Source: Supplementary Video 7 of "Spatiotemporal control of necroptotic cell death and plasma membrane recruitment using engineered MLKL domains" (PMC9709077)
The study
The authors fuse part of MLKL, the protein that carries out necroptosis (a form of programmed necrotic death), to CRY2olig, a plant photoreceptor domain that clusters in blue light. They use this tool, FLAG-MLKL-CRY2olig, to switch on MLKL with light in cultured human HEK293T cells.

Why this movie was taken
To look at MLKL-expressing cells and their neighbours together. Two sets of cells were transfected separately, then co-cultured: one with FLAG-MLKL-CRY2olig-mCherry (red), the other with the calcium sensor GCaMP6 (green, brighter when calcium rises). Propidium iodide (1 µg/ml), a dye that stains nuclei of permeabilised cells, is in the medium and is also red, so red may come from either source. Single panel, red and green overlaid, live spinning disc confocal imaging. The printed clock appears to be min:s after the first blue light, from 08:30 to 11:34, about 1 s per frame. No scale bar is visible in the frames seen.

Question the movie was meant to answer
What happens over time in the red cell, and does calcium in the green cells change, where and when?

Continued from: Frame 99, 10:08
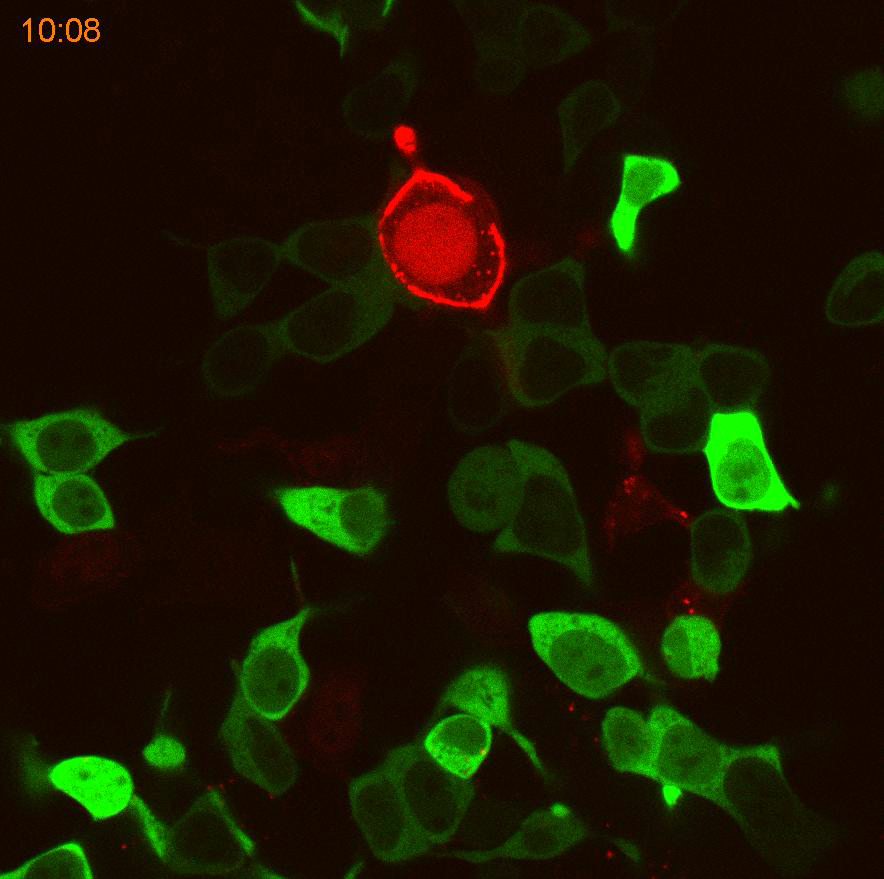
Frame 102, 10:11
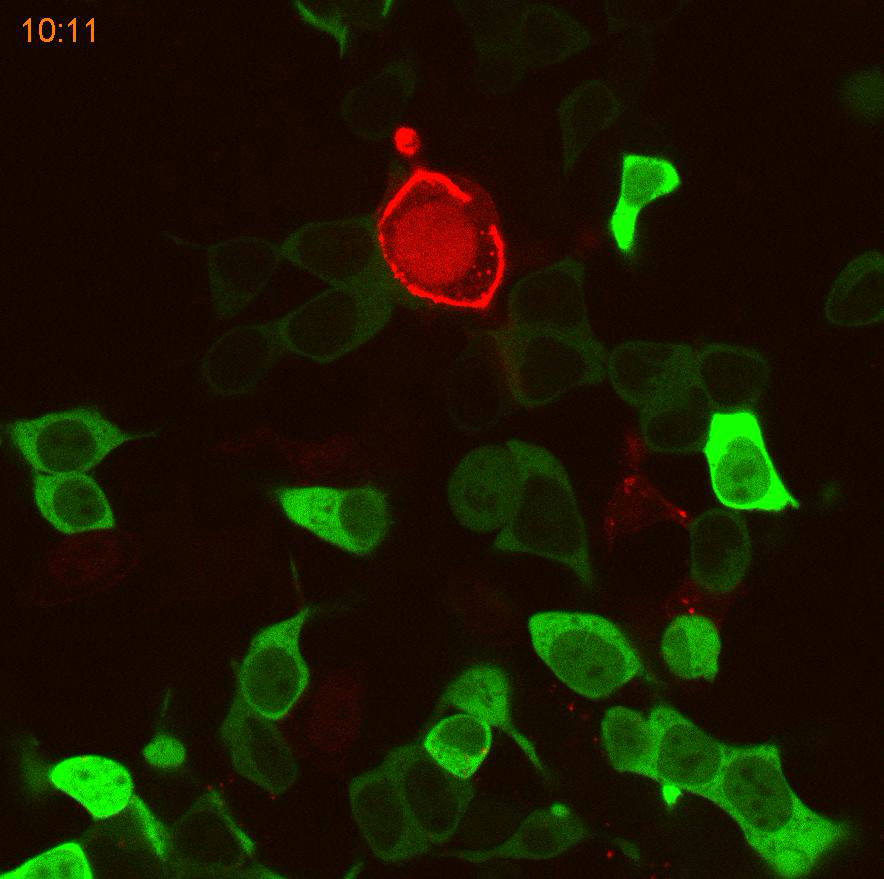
The calcium response reaches its last clear recruit, a GCaMP6 cell in the lower right, about 7 s after the wave began. At 10:08 this cell is faint; by 10:09 its upper end brightens beside an already raised neighbour, and by 10:10 calcium fills the body and lower process, with the nucleus following. This progression over 1 to 2 s fits self-amplifying ER release. Because that end also faces the MLKL cell, the start point cannot separate diffusing ATP from relay by the neighbour. In the lower left corner cell, calcium also climbs in the previously darker nucleus.

Other responders hold a plateau, with slight dimming near the MLKL cell and at the top, perhaps as pumps begin to clear calcium.

The MLKL cell shows local osmotic swelling rather than ballooning. The knob on its process has nearly doubled in area since 10:03 and rounds into a bleb with a small dark pocket. The nucleus has grown by more than a quarter in area while losing about a quarter of its signal, and the nearby cytoplasm has brightened. Dilution by swelling can account for much of that loss; escape of fusion protein into the cytoplasm probably adds to it.

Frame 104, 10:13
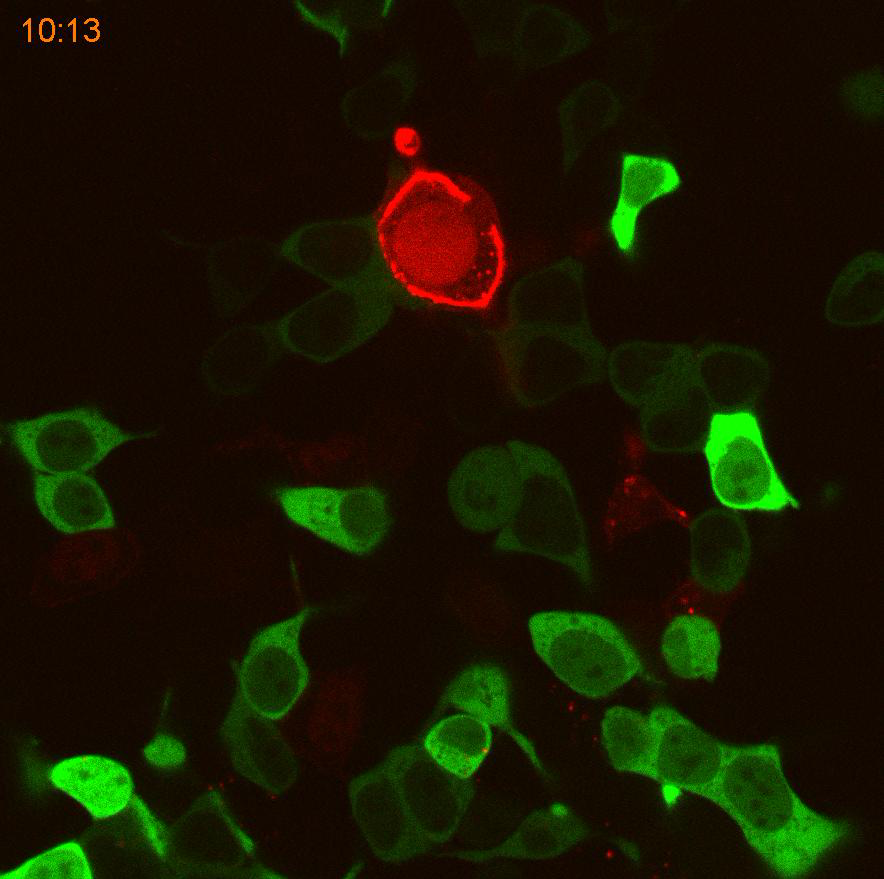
The GCaMP6 cells are moving from recruitment to recovery: no new cell joins, and calcium begins to fall, most clearly in two weakly labelled early responders. The angular cell left of the MLKL cell's touching neighbours fades stepwise through 10:12 and 10:13, and a faint cell just below the MLKL cell nearly disappears. They therefore stayed raised for about 8 to 9 s, probably until ER and plasma-membrane pumps outpaced release.

The touching neighbours dim only slightly, so recovery does not simply follow distance. More distant cells mostly hold their plateau, with modest dimming in the lower right group. Continuing agonist, probably ATP, or calcium entry could sustain them; receptor desensitisation and differing pump capacity could explain the uneven decline.

In the MLKL cell the break in the rim has nearly stopped widening and the bulge still covers it. The darker pocket in the knob of its process grows, perhaps fluid or a vacuole in a swelling bleb. The nucleus keeps losing signal and contrast with the cytoplasm, so propidium iodide does not yet visibly accumulate there, and the cell as a whole does not balloon.

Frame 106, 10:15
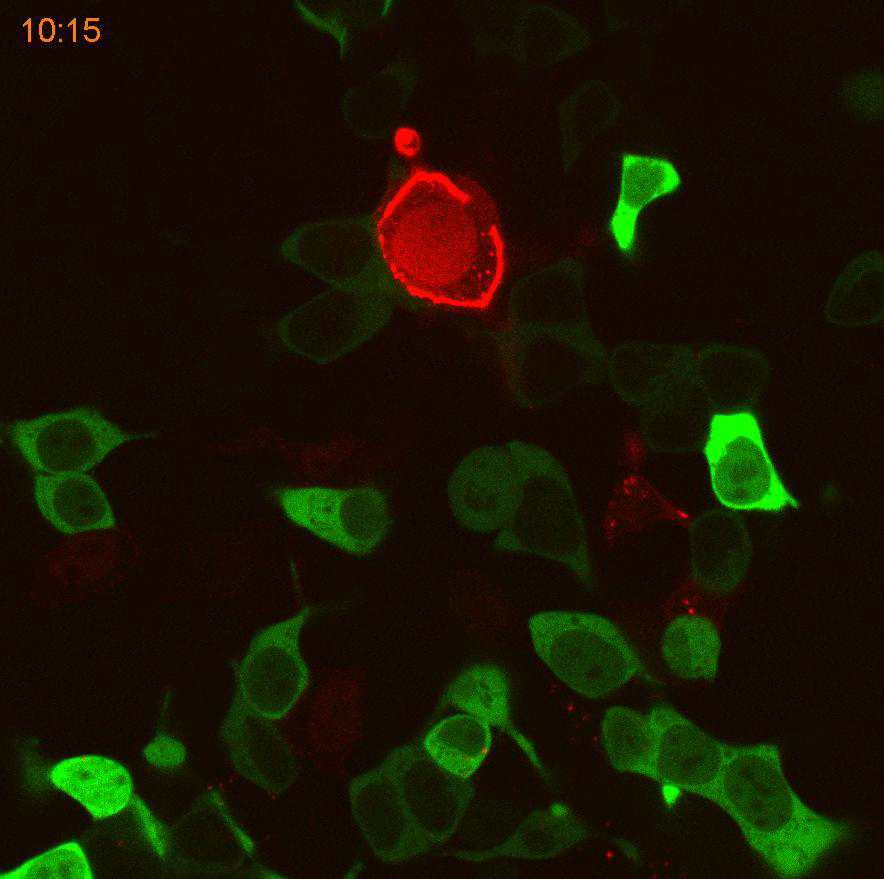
Calcium continues to fall in the GCaMP6 cells as recovery broadens, probably because SERCA and plasma-membrane pumps now outpace release and entry. To the left of the MLKL cell, the round cell below the angular one fades through 10:14 and has almost vanished by 10:15; the angular cell is nearly gone too. The lower touching neighbour, the cells to the right of the MLKL cell and a top cell dim more gradually, while the upper touching neighbour stays level. Weakly expressing cells would drop below detection first, so disappearance does not necessarily mean faster clearance.

Farther away, the large oval cell and the joined lower right group also lose some signal but remain well above their earlier baseline. The brightest cells appear steady, although saturation could hide a small fall. Unequal decline argues against uniform bleaching, and fits receptor desensitisation or fading agonist, still probably ATP.

The MLKL cell keeps its broken rim and bulge. Its swollen nucleus is now close to its dimmest, about a third below its signal before the break, with no sign yet of dye uptake.

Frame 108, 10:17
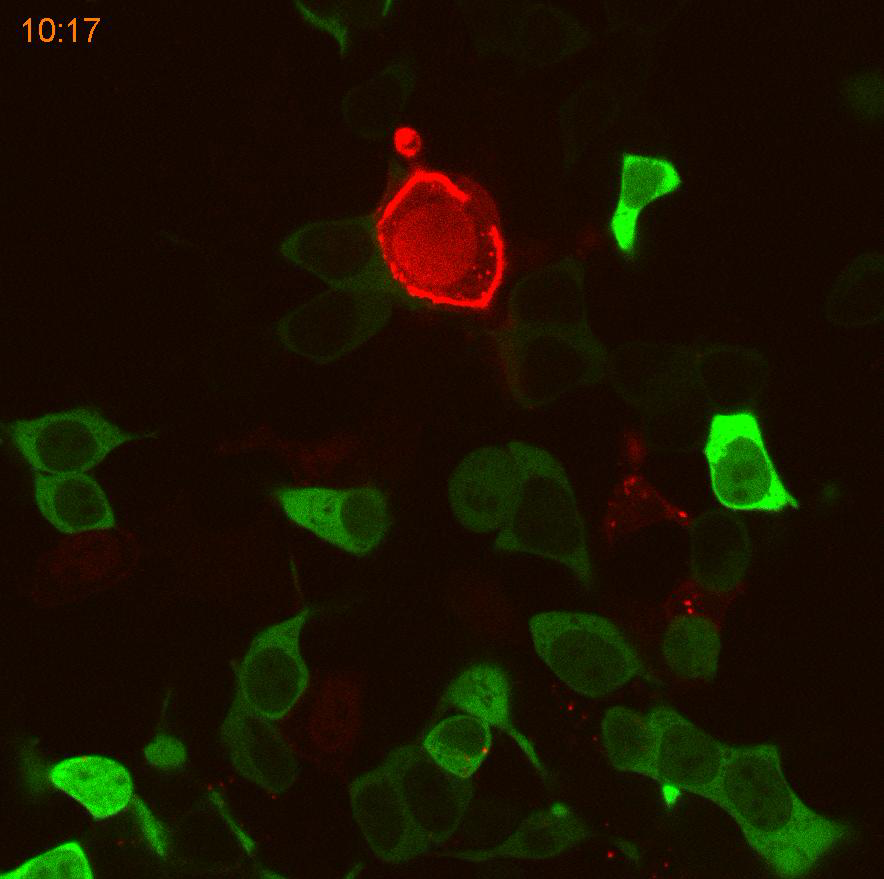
Calcium recovery is spreading to GCaMP6 cells farther from the MLKL cell, as pumps return calcium to the ER and push it out of the cell. To the right, the joined pair and the cell tucked below it fade through 10:16 and are barely visible by 10:17. The right-edge cell, recruited only at about 10:08, also nearly disappears. Its roughly 9 s response resembles that of the early responders that faded first, so duration may be set partly within each cell, by receptor desensitisation or store depletion, rather than only by loss of agonist.

In the round cell below the dim punctate MLKL cell, cytoplasmic signal falls to nearly the nuclear level. This fits clearance from the cytosol first, with nuclear calcium following through the pores.

The MLKL cell's two touching neighbours now part ways: the lower one has lost roughly 40% of its rise since 10:12, while the upper one has not changed. The left-edge pair changes little, so recovery is still uneven. The MLKL cell shows no further rupture; its bulge persists and its swollen nucleus is at its dimmest.

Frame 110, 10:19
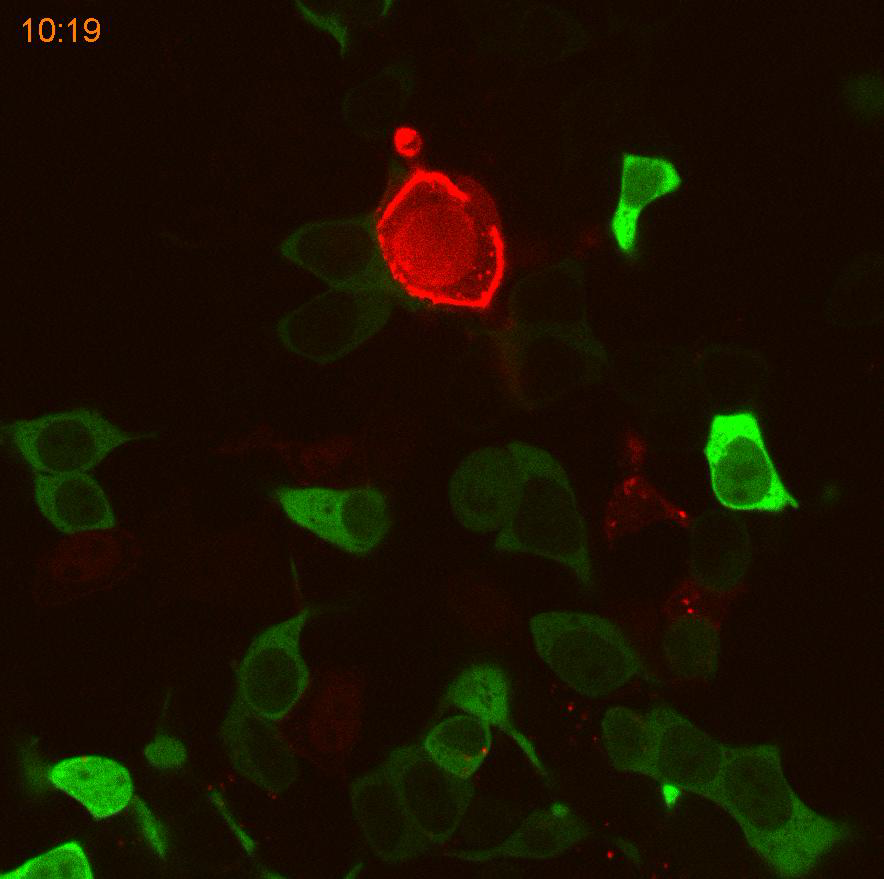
Calcium recovery continues in the GCaMP6 cells with no clear new rise, as pumps keep lowering it. The steepest loss is around the dim punctate MLKL cells. The round cell below the lower one dims progressively through 10:18, and by 10:19 its nucleus has fallen along with its cytoplasm. This supports the earlier idea that nuclear calcium follows the cytosol down through the pores. The oval cell above it also fades to a faint outline. If this is the late responder recruited at about 10:08, its response lasted roughly 10 to 11 s, again similar to early responders and consistent with a duration set partly within each cell.

The adjoining cells to the lower right of the MLKL cell fade too, while its two touching neighbours stop falling, the lower one at a reduced level. Lingering agonist, probably ATP, or slower clearance could explain that contrast. The brightest cells stay high, though saturation may hide a fall.

The MLKL cell keeps its rim break and bulge, and its nuclear signal stops falling after about 10:18. The perinuclear cytoplasm is still brightening slowly, which could be fusion protein leaving the nucleus or the first dye entering.

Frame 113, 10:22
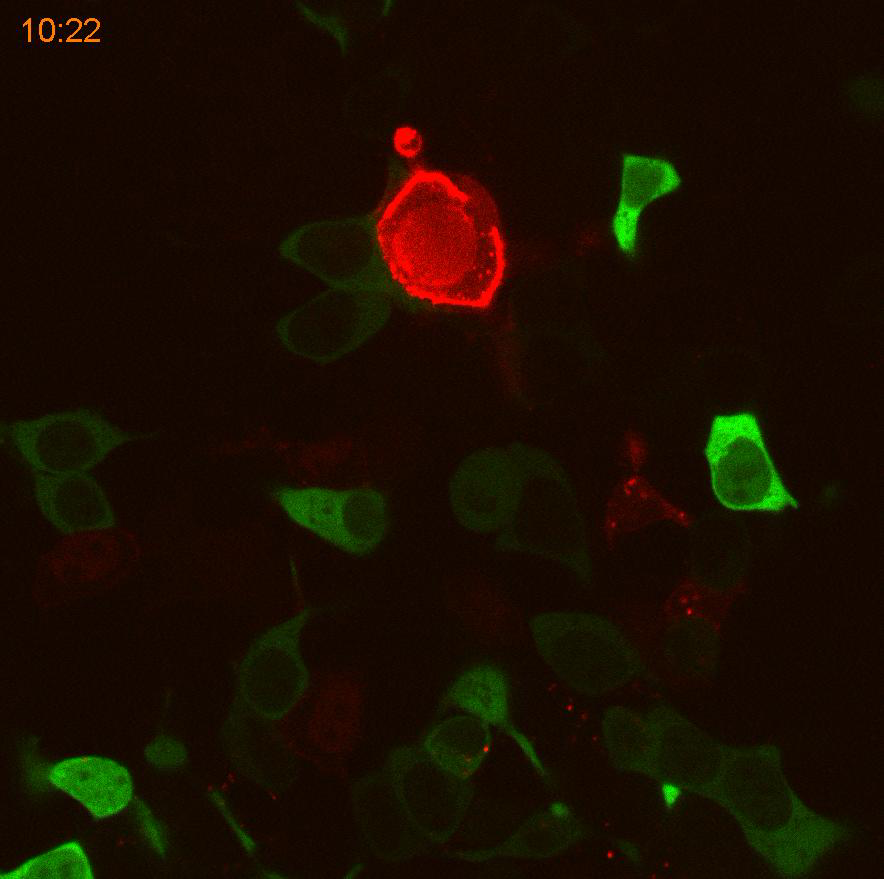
Calcium recovery now reaches cells that had held their plateau, as pumps keep overtaking release and entry in most of the field. The left-edge pair, nearly steady at 10:17, dims gradually, and its nuclei are now clearly darker than the cytoplasm. The joined cells below it, toward the bottom, also fade, the lower one almost to background. These declines are smooth over 3 s, slower than the 1 to 2 s recruitment, as expected when ATP-driven pumping rather than regenerative ER release sets the pace.

The two cells to the lower right of the MLKL cell and the one near the top almost vanish. Its touching neighbours instead stay raised, and the lower one shows a small second hump that peaks at about 10:21, resembling the double peak it gave before the wave. In the central pair, the elongated cell falls more than its round partner, so clearance or sensor level differs even between cells in contact.

The MLKL cell's nucleus begins to regain signal, first along its edge and most clearly on the side facing the rim break. This is probably the first propidium iodide, entering through or near the broken surface, about 17 to 19 s after the bulge appeared.

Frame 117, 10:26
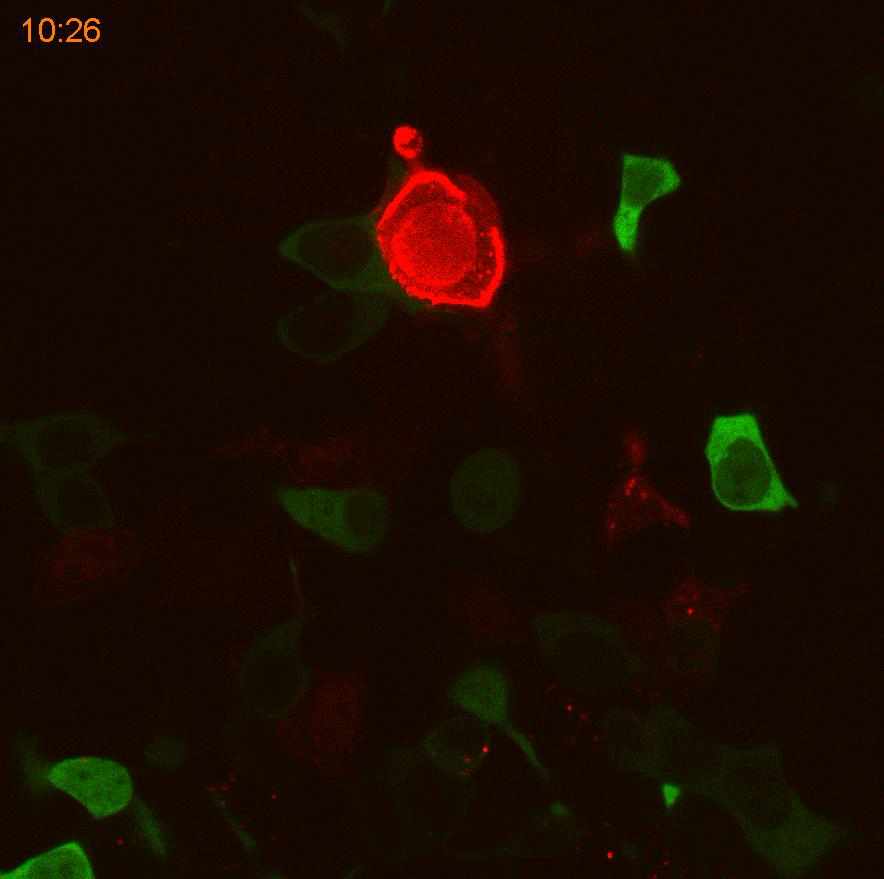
Most GCaMP6 cells are now returning to resting calcium about 23 s after the wave began, as ER and plasma-membrane pumps finish the clearance. The left-edge pair, the cells along the bottom and the joined lower right group all sink smoothly toward background. In the central pair, the elongated cell vanishes by about 10:25 while its round partner remains visible, extending their earlier difference. No second wave follows, so any continuing release from the MLKL cell is apparently too weak to re-excite these cells, or their receptors and stores are still refractory.

The two touching neighbours diverge further: the lower one dims after its small hump while the upper one holds. Sharing the contact zone therefore does not impose one time course, and local agonist alone cannot explain the difference. The strongly labelled cells at upper right, right and lower left are falling too, though they remain the brightest, so their earlier plateau was partly sensor or camera saturation.

The MLKL cell's nucleus gains signal steadily, brightest around its edge and on the side facing the rim break, and the surrounding cytoplasm brightens with it. Dye binding DNA and RNA fits this inward spread better than focus.

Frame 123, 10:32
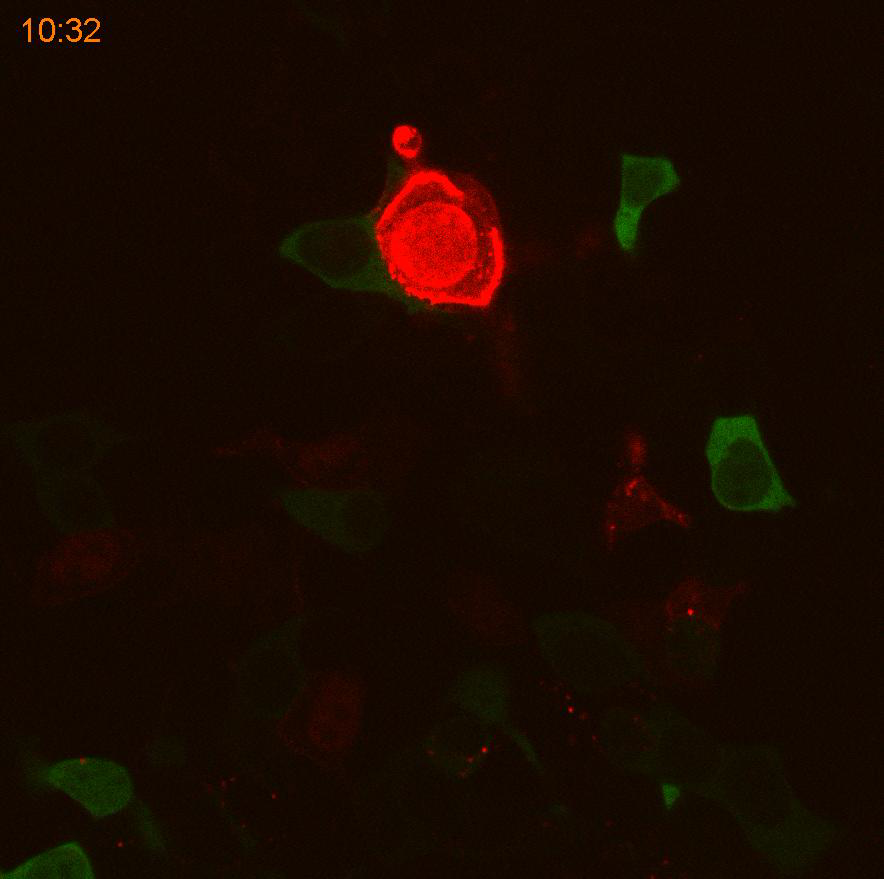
The MLKL cell now clearly admits what is probably propidium iodide. The nuclear gain that began at its edge near 10:20 spreads to the centre, and by 10:32 the nucleus stands out sharply. The cytoplasm around it brightens as well, as expected if dye also binds RNA, while the bulge over the rim break does not. Dye crossing a permeable membrane and binding nucleic acid fits this better than a focus shift, although the mCherry overlap leaves it unproven. The cell does not balloon, so leakiness needs only a local break. The first nuclear gain follows the start of the calcium wave by about 17 to 19 s; smaller signals such as ATP could have escaped earlier, and dye also needs time to accumulate to a visible level.

Calcium clearance is nearly complete elsewhere. The lower touching neighbour and the round central cell fade out by about 10:30, and the left-edge pair almost vanishes. The strongly labelled GCaMP6 cells continue to dim. Only the upper touching neighbour holds or slightly gains signal, consistent with continuing local release or calcium entry.

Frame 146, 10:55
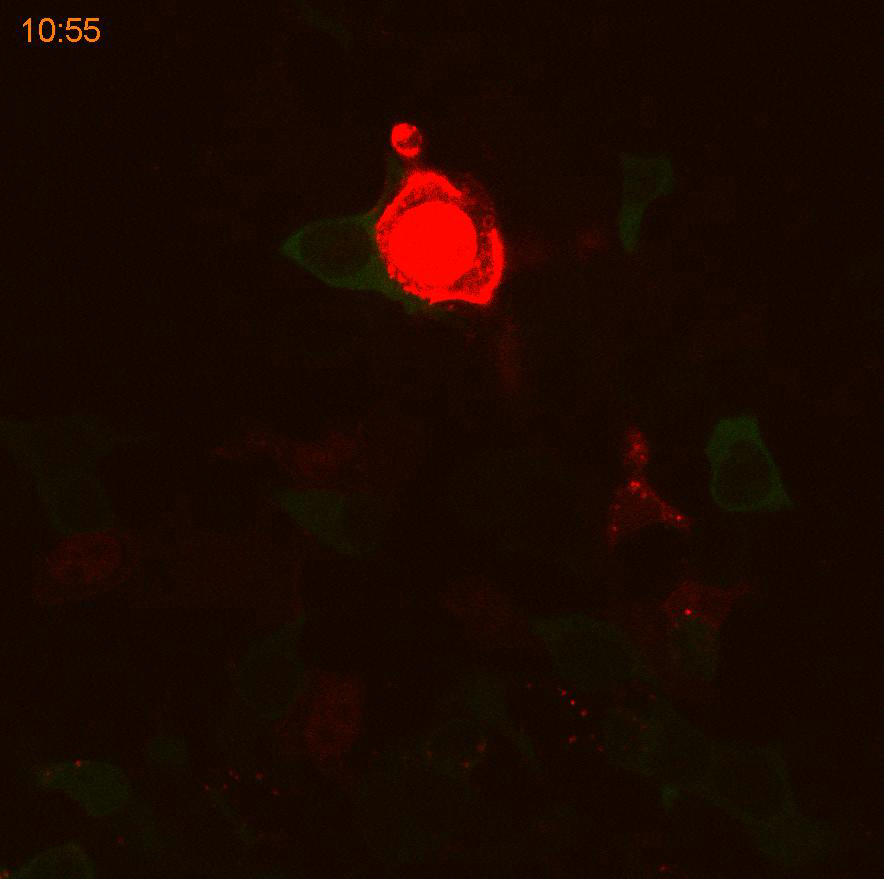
The MLKL cell continues to take up what is probably propidium iodide, so its plasma membrane appears to stay permeable rather than resealing. Its nucleus brightens steadily from 10:32 and is nearly saturated by about 10:47, hiding any later gain. The dimmer MLKL cells show no such nuclear rise, which argues against an imaging change and strengthens the dye-entry reading. Around the nucleus, the cytoplasm becomes brighter and more granular, perhaps from dye binding RNA. The bulge over the rim break does the opposite and loses signal, probably because soluble fusion protein escapes from it, and a small ring-like vesicle appears at the lower end of the break by 10:55. This could be membrane damage or repair. The cell does not balloon.

The strongly labelled GCaMP6 cells lose most of their remaining signal by about 10:44, then level off, as pumps restore low calcium. Only the upper touching neighbour stays raised. Its signal was undetectable before 09:38, so high sensor expression alone cannot explain this; continued local release from the MLKL cell or calcium entry could. No second wave follows, although the MLKL cell seems leakier than before.

